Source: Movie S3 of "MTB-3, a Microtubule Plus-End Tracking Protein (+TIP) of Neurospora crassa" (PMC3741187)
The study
MTB-3 is the N. crassa homologue of EB1, a conserved protein that binds the growing plus ends of microtubules. The authors tag MTB-3 with GFP and film it in living hyphae of wild type, after cytoskeletal drugs and in motor-protein mutants; they also study strains lacking the mtb-3 gene.

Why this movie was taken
It belongs to the part testing whether microtubule motor proteins matter for MTB-3. The strain is the ro-3 mutant, which has a UV-induced point mutation in p150Glued, the largest subunit of dynactin (a dynein-associated complex). Green is MTB-3-GFP, expressed from the ccg-1 promoter; there is no second marker. Single panel, mature hypha, laser scanning confocal microscopy of living cells (100x oil objective, inverted agar block method). The printed clock runs from 0.0 to 99.1 s; many file frames are repeats. No scale bar is visible in the frames supplied. The white strip at the left edge and the text are not part of the specimen.

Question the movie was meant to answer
How is MTB-3-GFP distributed in a hypha of the dynactin mutant, and how does it behave over time?

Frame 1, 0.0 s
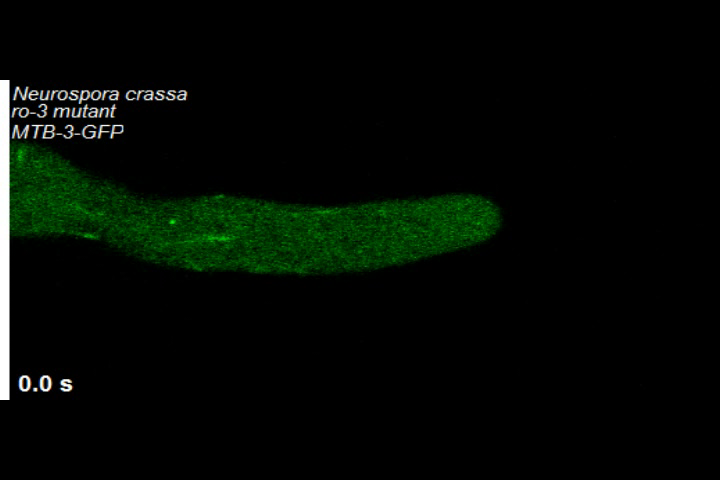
A Neurospora hypha grows by delivering secretory vesicles to its apex, partly along microtubules that run lengthwise through the cytoplasm. In other work, EB1 proteins recognise the freshly added, GTP-like tubulin at a growing plus end and turn over there within seconds, so each growing end carries a short "comet" while most EB1 stays soluble. Dynactin helps dynein move cargo toward minus ends, and its p150Glued subunit can bind both microtubules and EB1. The ro-3 mutation therefore tests whether MTB-3 needs intact dynactin to load onto plus ends, or whether dynactin affects it indirectly, by shaping the microtubule array.

At the start, most MTB-3-GFP fills the cytoplasm as a diffuse, grainy pool reaching right into the apex, probably enlarged by ccg-1-driven expression. The pool has no dark round gaps like the probable nuclei in the paper's wild-type movie, so no nuclei are evident in this section; in Aspergillus, dynein and dynactin spread nuclei along the hypha (PMC6065395). Only a few structures stand out, all well behind the tip: short streaks roughly along the hyphal axis, some close to the cell edge, and one compact spot. The streaks could be MTB-3 on plus ends or along microtubule segments; the spot could be an end seen in cross-section or an aggregate. The apical dome shows no clear comets in this optical section. One frame cannot show whether anything is moving, nor whether the hypha is growing.

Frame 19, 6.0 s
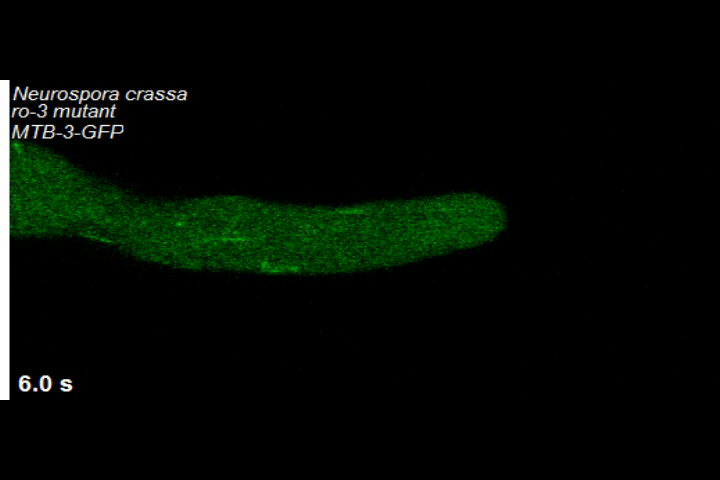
The hypha is probably elongating: its apex moves forward slightly over 6 s, although stage drift could contribute to so small a shift. Subapical MTB-3-GFP structures also move tipward, but at different rates. The compact spot advances only a little more than the apex, so its motion could be bulk flow; in other Neurospora work, cytoplasm and microtubules move forward with the growing tip. The central streak and the streak near one side of the cell each travel about three times as far as the apex, which fits MTB-3 on polymerizing plus ends or on sliding microtubules. The edge streak by the narrower neck covers about twice the apex's advance.

MTB-3 binding also changes locally. The spot dims and a peripheral patch fades, while a new cluster brightens along the opposite edge from about 3 s. These changes could reflect binding turnover or structures crossing the focal plane. MTB-3 can therefore still form moving, microtubule-like structures in this dynactin mutant, but the apical dome remains diffuse, without clear comets.

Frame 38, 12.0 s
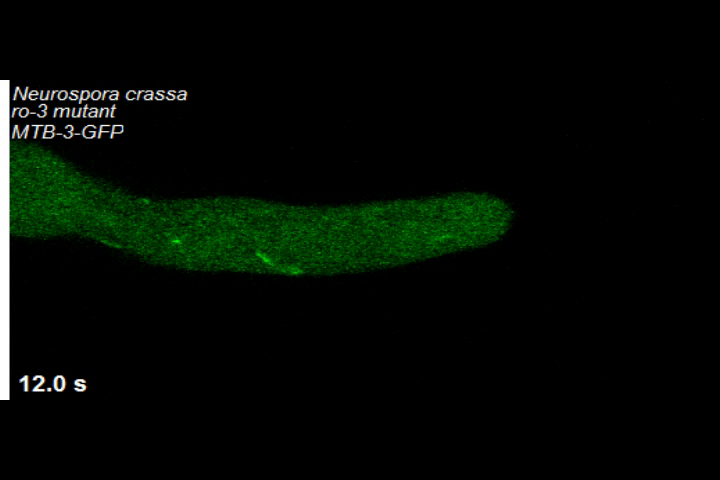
MTB-3 keeps exchanging between structures while the hypha elongates: the apex advances again, which makes growth more likely than drift. The central streak and the original spot vanish by about 7 s, and the streak near the opposite edge is lost by about 9 s. From about 10 s a different spot brightens, deeper in the cell than the lost one. Either plus ends lose and gain MTB-3 as growth stops and starts, or microtubules pass through the thin optical section.

The cluster noted earlier resolves into a bent, oblique line running from the interior to the cell edge. It persists with little forward travel, so it looks less like a moving comet than MTB-3 along a curved microtubule or bundle. In contrast, the streak by the narrower neck slips tipward one and a half to two times as far as the apex. Cytoplasm must speed up somewhat through a constriction, so bulk flow could still account for this.

A faint streak appears just behind the dome at 12 s, hinting that microtubules may reach this region; one frame cannot establish a comet.

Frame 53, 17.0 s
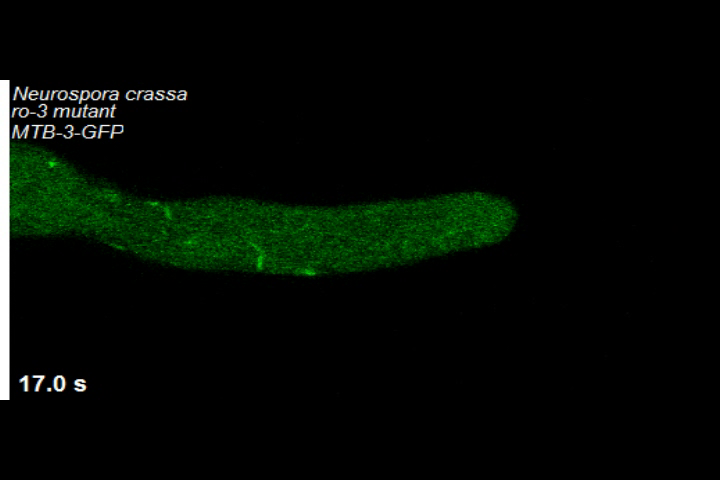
MTB-3 now marks microtubule-like structures running across the hypha as well as along it. By the neck, a spot at the cell edge appears at about 14 s and becomes a segment reaching inward by 17 s. On the opposite side, a nearly transverse segment brightens beside the oblique line as that line fades. Growth, bending or a change of focus could explain both. Misdirected microtubules are plausible, since dynein-dynactin helps organize the microtubules of Neurospora (PMC5133687).

My single curved microtubule now looks unlikely: the patch at its edge end separates and moves tipward nearly three times as far as the apex, so it is probably a different microtubule, growing or sliding.

The streak behind the dome proves real: it sharpens at 13 s and by 16 s has run about three times as far as the apex, as MTB-3 on a growing plus end would. It then nearly disappears by 17 s, about a hyphal width short of the tip. MTB-3 can thus label structures near the apex despite the mutation, but only briefly in this section.

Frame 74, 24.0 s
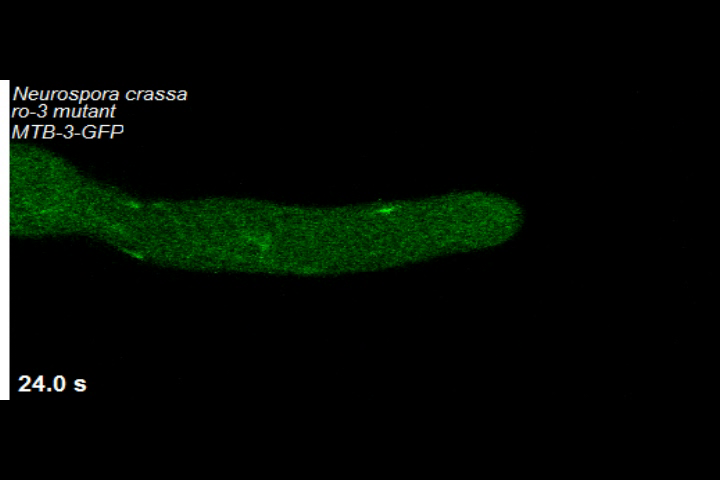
MTB-3 now separates travelling ends from structures merely carried with the cytoplasm. Along both sides of the neck, edge streaks move tipward steadily, three to four times as far as the slowly advancing apex. These are the best candidates here for MTB-3 on growing plus ends, although sliding microtubules remain possible. By contrast, the patch that outran the apex earlier now only keeps pace with it and fades by 24 s, as expected if its microtubule paused and lost MTB-3; leaving focus could look similar.

The oblique line noted as fading brightens again at 19–21 s and joins the transverse segment in a bent or branched figure. Both drift with the apex, then dim, so they probably mark crossing or buckled microtubules. By the neck, the inward limb disappears and returns within about a second, suggesting focus changes more than regrowth.

Nearer the apex, a streak appears at the cell edge at 19 s and brightens without advancing, so labelling alone does not indicate growth. The dome stays diffuse.

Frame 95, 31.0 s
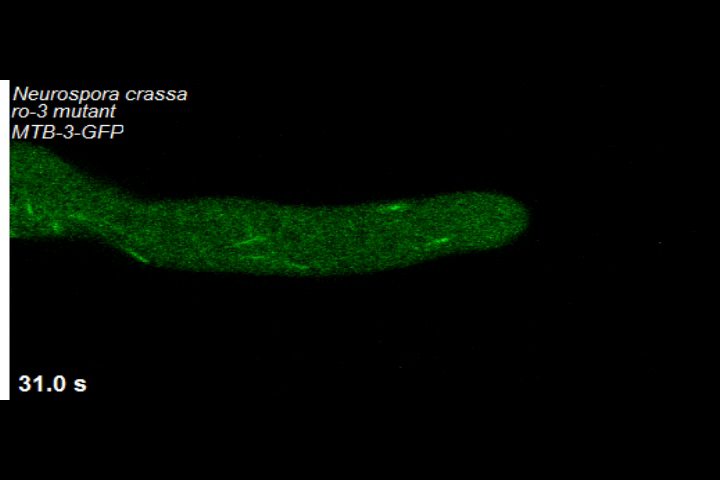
MTB-3 now marks a structure moving away from the tip while the hypha keeps elongating. Near the apex, a streak appears at 26 s along the edge opposite the older one, slips backward until about 30 s, then brightens by 31 s. Bulk flow toward the tip cannot explain this. It could be a plus end growing rearward, a sliding microtubule, or an oblique microtubule crossing the section. Rearward growth would not by itself be a mutant trait: other work reports mixed microtubule polarity at N. crassa tips (PMC5133687). One streak does not establish it here.

By contrast, the older edge streak moves tipward one and a half times as far as the apex. At the neck, one edge streak is lost by 27 s and the other merely follows the apex, so the fast runs I favoured as growing plus ends have ended.

The branched figure gives way by 31 s to separate oblique streaks, supporting crossing microtubules over one branched structure. Behind the neck, short segments, one almost transverse, appear by 29 s and shift tipward. The transverse one moves sideways to its own axis, so it is probably carried rather than growing.

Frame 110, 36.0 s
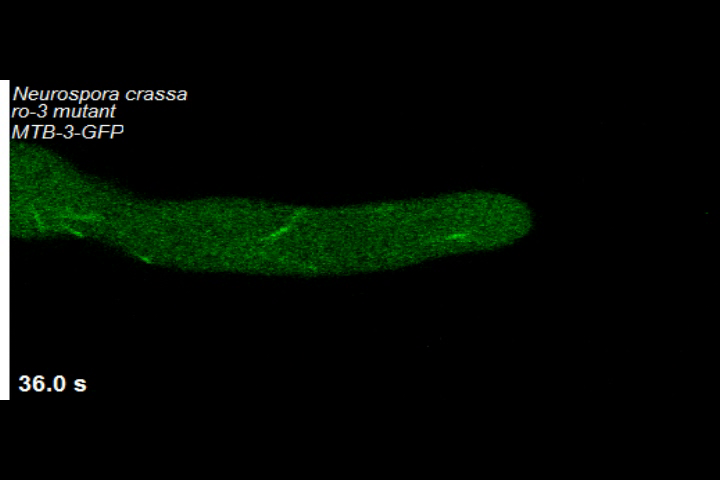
MTB-3 now marks fast tipward runs in three parts of the hypha. The streak nearest the dome moves about four times as far as the apex over 5 s, without reaching the tip. That fits MTB-3 on a growing plus end better than simple carriage, though a sliding microtubule would look similar. The streak on the opposite edge lengthens by 33 s, then nearly fades, and the dome stays diffuse.

Mid-hypha, the oblique streak blurs at 32–33 s but its front keeps going, about six times as far as the apex, and by 35 s it joins a fainter limb reaching the cell edge. Growth along an existing microtubule is possible, but because the limb is visible first, a curved microtubule tilting into focus could contribute.

Behind the neck, a short streak hugging the cell edge covers about five times the apex's advance, and the transverse segment about twice. The hypha is wider there than near the apex, so the flow needed to fill the growing tip should be slower than the apex. Growth or sliding therefore fits the edge streak; the transverse segment may be dragged along by another microtubule or a local stream.

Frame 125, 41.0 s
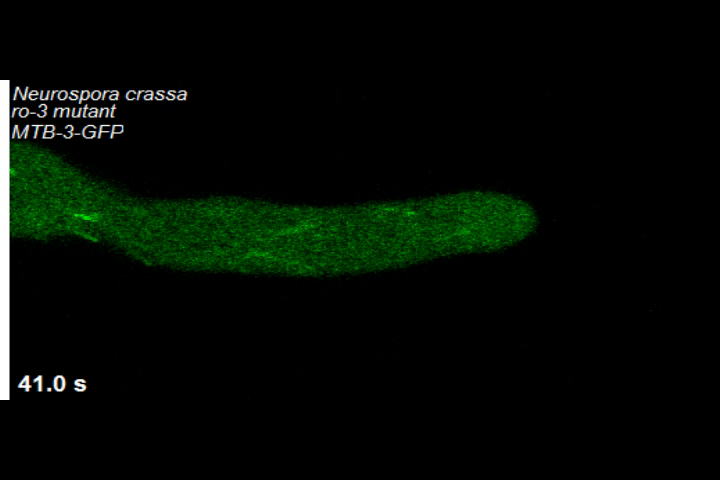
The fast MTB-3 run near the apex ends, as expected if a growing plus end pauses and then loses its MTB-3. From 36 to 38 s the streak roughly keeps pace with the apex, tilting and lengthening, then nearly disappears by 39 s without entering the dome. The microtubule could instead have left the focal plane.

Mid-hypha, the bright segment does not follow the limb to the cell edge. The limb fades by 39 s while the segment turns closer to the hyphal axis and its front runs on, about five times as far as the apex. This weakens growth along that limb; a microtubule extending or sliding on its own path fits better. Behind it, a new spot appears by 39 s and becomes a faint streak.

At the neck, the edge streak moves three to four times as far as the apex, while the streak beside it brightens strongly by 40–41 s but hardly advances. Shared flow would carry both, so the edge streak is probably growing or sliding. Its neighbour shows that local MTB-3 signal can rise without tipward growth.

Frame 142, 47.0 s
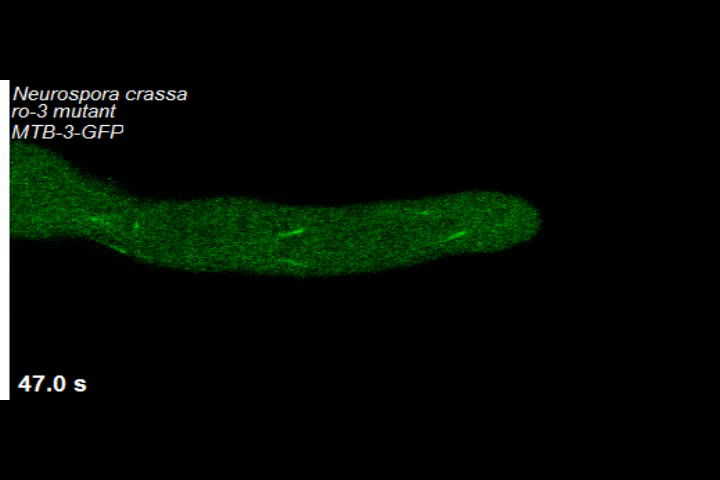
MTB-3-labelled structures now run in both directions. The edge streak at the neck speeds tipward along the cell contour from about 43 s, going about six times as far as the apex and about three times as far as the MTB-3 streak beside it, which dims as it drifts. Flow should be slower beside the wall, so growth of a plus end fits best, though motor-driven sliding would look similar. Mid-hypha, along the same side of the cell, a streak clear from 45 s moves the opposite way, rearward and roughly along its own length, several times as far as the apex advances. Forward bulk flow cannot cause this; rearward growth or sliding could.

Deeper in the mid-hypha, the segment blurs by 44 s, then sharpens at 45 s without advancing, as expected of a microtubule returning to focus or MTB-3 rebinding. Near the apex, a streak emerges at about 45 s and becomes shorter and brighter by 47 s while shifting slightly rearward; on the opposite edge, a small streak advances about three times as far as the apex. The dome still lacks clear comets.

A short transverse segment appears just ahead of the neck by 47 s, so MTB-3 again marks a structure across the growth axis.

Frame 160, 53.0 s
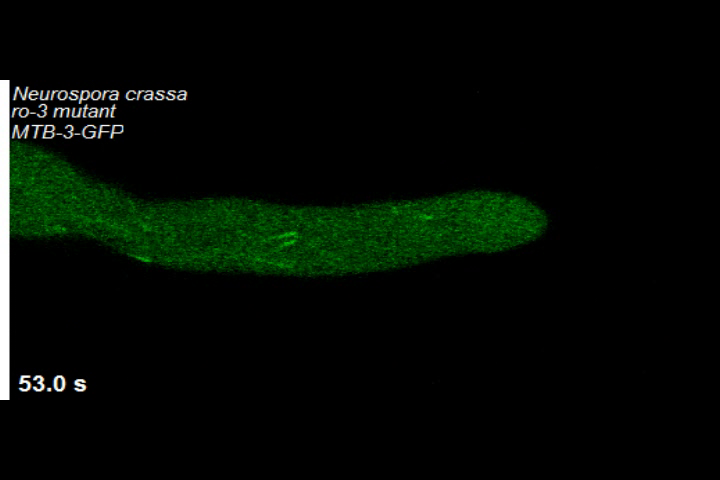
MTB-3 stays on the neck edge streak through this whole interval, so the fast run noted earlier continues. The streak follows the cell contour steadily, covering four to five times the apex's advance. The transverse segment deeper in the cell rounds into a spot by 48 s, covers less than half that distance, and has nearly gone by 53 s. Because the wall-side structure outpaces the interior one, polymerization or sliding again explains it better than bulk flow.

The rearward-moving streak near the mid-hypha edge also keeps going, retreating about three times as far as the apex advances. Sustained travel along its own length makes tilting through the section less likely and favours a rearward-growing plus end or a sliding microtubule. Beside it, a second MTB-3 streak appears at 48 s next to the bright segment and lies nearly parallel to it from 49 s. Its front moves tipward while the older segment's front slips slightly back, so flow cannot be carrying both as a unit.

Near the apex, the bright streak shortens, its front slips rearward, and it is lost by 50 s. A spot opposite it, clear at 52 s, barely moves. The dome remains diffuse.

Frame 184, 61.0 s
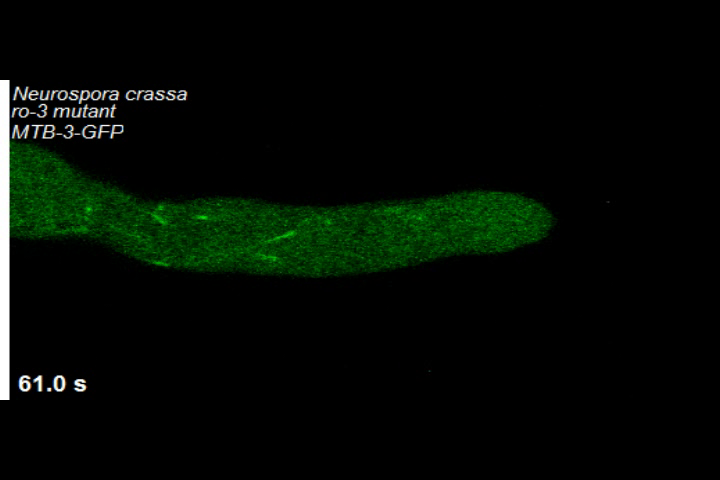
MTB-3 now marks several plus-end candidates in and just ahead of the neck. The clearest appears at 54–55 s at the cell edge opposite the long-running streak, lengthens, and heads obliquely inward and tipward. By 61 s its front has gone roughly six times as far as the apex, with its rear following. This is what a comet on a growing plus end would do, though sliding remains possible. Its inward path makes simple carriage along the hypha unlikely. Ahead of it, a short streak appears by 58 s and also outruns the apex, while the older edge streak continues at about two to three times apex speed.

A spot behind the neck, clear from 58 s, barely moves, so not every labelled structure is swept along by flow there; it may be anchored or a microtubule crossing the section.

Mid-hypha, the streak travelling rearward dims at 54–56 s, sharpens again and keeps retreating, about twice as far as the apex advances. Of the nearby pair, one streak is lost after 55 s, while the other's front stays nearly fixed as the apex advances, suggesting a restrained microtubule. The spot near the apex fades without progressing, and the dome remains diffuse.

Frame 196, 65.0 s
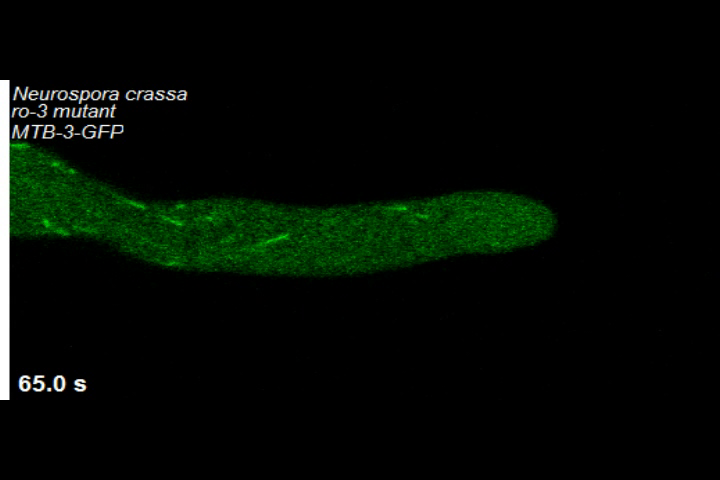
MTB-3 now lights up many more structures in and behind the neck, and several run tipward. The oblique comet candidate turns closer to the hyphal axis, and its front moves about five times as far as the apex. Its small neighbour stretches into a short streak and goes about six times as far; the opposite edge streak goes about three times as far before fading. The neck is only slightly narrower than the hypha ahead of it, so filling the growing tip requires flow there only modestly faster than the apex. Growing or sliding microtubules explain these speeds better. A spot at the neck entrance stays put until lost by 64 s, again against shared flow.

A new edge streak, clear from 63 s, also runs tipward and lengthens, perhaps a growing microtubule. Behind it, spots appear near both edges from 63 s; so many at once suggests a focus change as well as new binding.

Mid-hypha, the rearward-moving streak continues, about three times as far as the apex advances, until it meets the tail of the long streak by about 65 s. Bulk flow cannot explain this retreat of about 20 s. The long streak's front also slips backward. Near the apex, an edge streak brightens from 62 s without advancing, and the dome stays diffuse.

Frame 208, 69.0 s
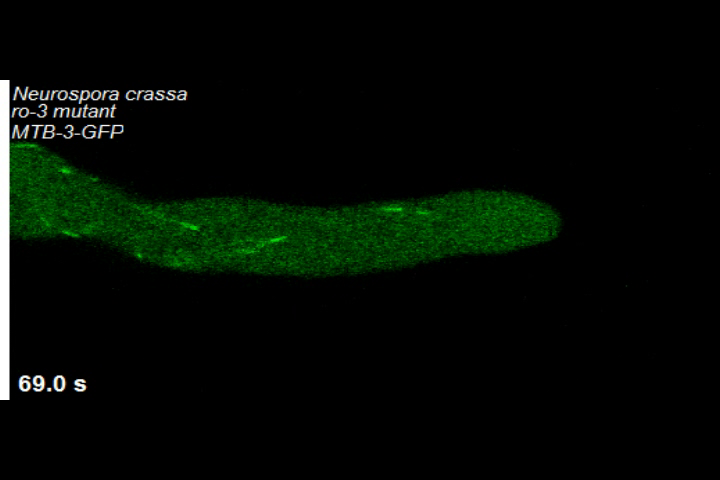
MTB-3-labelled ends move independently in the neck, as expected if microtubules grow or slide individually rather than being carried together. Of two spots on one edge behind the neck, the leading one goes at least four times as far as the apex and the trailing one about three. On the opposite edge, a spot stays put and fades while the streak beside it slides tipward. Growth or sliding must therefore add to any flow.

The oblique comet candidate keeps its pace of about five times apex speed, and the edge streak behind it falls in along the same line. They nearly join at 67 s before the rear one fades, probably marking two microtubules on a shared path or a bundle.

Near the apex, the edge streak slips slightly rearward as the tip advances. This is a weaker rearward case than the long mid-hypha run, and a microtubule sliding or tilting would look similar. The mid-hypha streak's bright part shortens with its front nearly fixed, consistent with a restrained microtubule losing MTB-3 or tilting out of focus. The dome remains diffuse.

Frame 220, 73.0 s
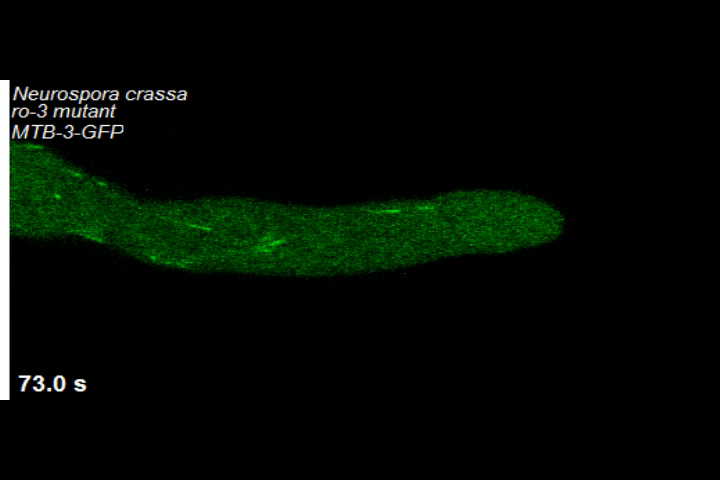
MTB-3 now tracks one of the fastest runs in this neck region, along one cell edge. The streak there lengthens and hugs the wall while its front covers roughly seven times the apex's advance. The spot ahead of it on that edge moves about four times as far. On the opposite edge, the trailing spot stretches into a streak by 70 s and now moves about as fast as the leading one, which had outrun it. Shared flow cannot explain such changing, unequal speeds; growing plus ends fit best, with sliding still possible.

The oblique comet candidate slows to between three and four times apex speed and dims, as expected if its end loses MTB-3 or leaves focus. Mid-hypha, the restrained streak forks by 73 s with its front still fixed, probably a second microtubule crossing it.

Near the apex, the edge streak extends rearward while its front barely shifts, and its neighbour brightens around 71 s with little advance. Rearward growth is plausible, but a microtubule tilting into focus could do the same. The dome stays diffuse.

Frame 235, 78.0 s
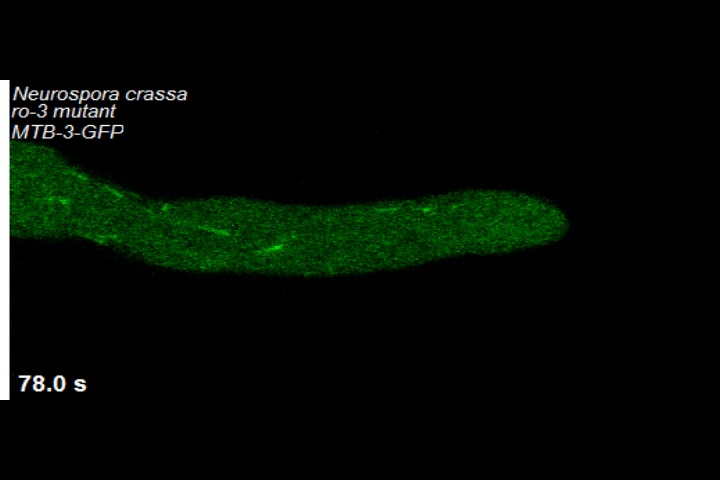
MTB-3 stays on the oblique comet candidate, which has now run tipward for over 20 s. Its front again covers three to four times the apex's advance, and it brightens rather than dying out, so its recent dimming did not mean its end was losing MTB-3 for good. Persistent growth of one plus end fits, though sliding still could too.

Other ends in and near the neck behave differently. On one edge the leading streak moves at a similar pace and lengthens, while the spot behind it only matches the apex. On the opposite edge, the neck streak stalls after 74 s; farther forward, two labelled structures merge by 75 s, advance, then vanish by 78 s. A spot appears at the cell edge at 77 s and stays put, perhaps a microtubule crossing the section.

Mid-hypha, the fork resolves into one streak by 76 s with its front still fixed, supporting two crossing microtubules. Near the apex, the edge pair flickers without advancing, and the dome remains diffuse.

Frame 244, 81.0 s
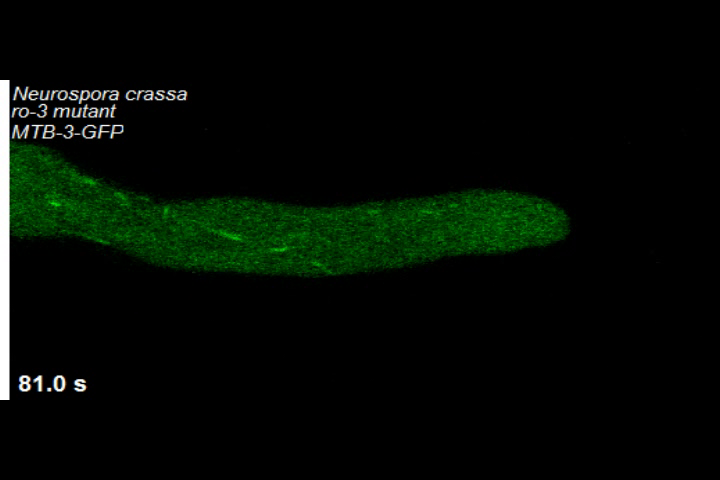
MTB-3 still rides the oblique comet candidate tipward, its front covering about five times the apex's advance, as expected of a persistently growing plus end; sliding is not excluded. Mid-hypha, the streak I called restrained starts to move: it swings closer to the hyphal axis and its front creeps forward from 80 s, then the signal shortens. Any restraint was therefore temporary, though the shift is small and tilting could contribute.

Ahead of it, a faint mark at the cell edge becomes an oblique segment by 80 s, reaching inward and rearward while its outer end hardly moves. Rearward growth would fit mixed polarity, but so would a microtubule rotating into focus.

In the neck, the stationary edge spot resolves into a short transverse segment, supporting a microtubule lying across the hypha. Near the apex, the rear streak of the edge pair shortens from its front, then both nearly fade by 81 s without advancing. The dome remains diffuse.

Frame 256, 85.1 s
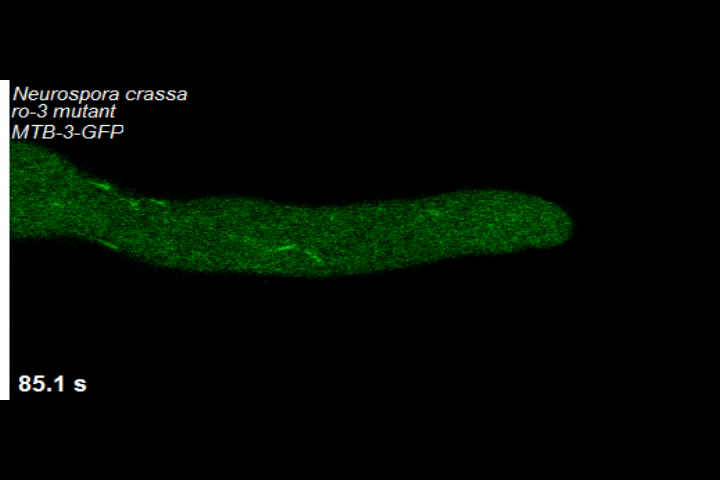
MTB-3 now gives a second clear case of movement away from the tip. The oblique segment mid-hypha pulls its outer end off the cell edge and travels rearward and inward, roughly along its own length, about three times as far as the apex advances the other way. Its direction and pace resemble the longer rearward run seen earlier in this region. This weakens my suggestion that a microtubule was merely rotating into focus and strengthens the case for plus ends pointing both ways, though rearward sliding remains possible. It nearly meets the streak behind it, whose front moves tipward until 83 s and then stalls.

The long-running oblique comet candidate ends: it broadens and blurs from 82 s and is almost gone by 85 s, so its end probably left focus, lost MTB-3, or both.

In the neck, three streaks on one edge advance about four to six times as far as the apex, the foremost lengthening as it brightens. The opposite streak covers less, while the transverse segment fades in place, so flow alone still cannot explain these speeds. The dome remains diffuse.

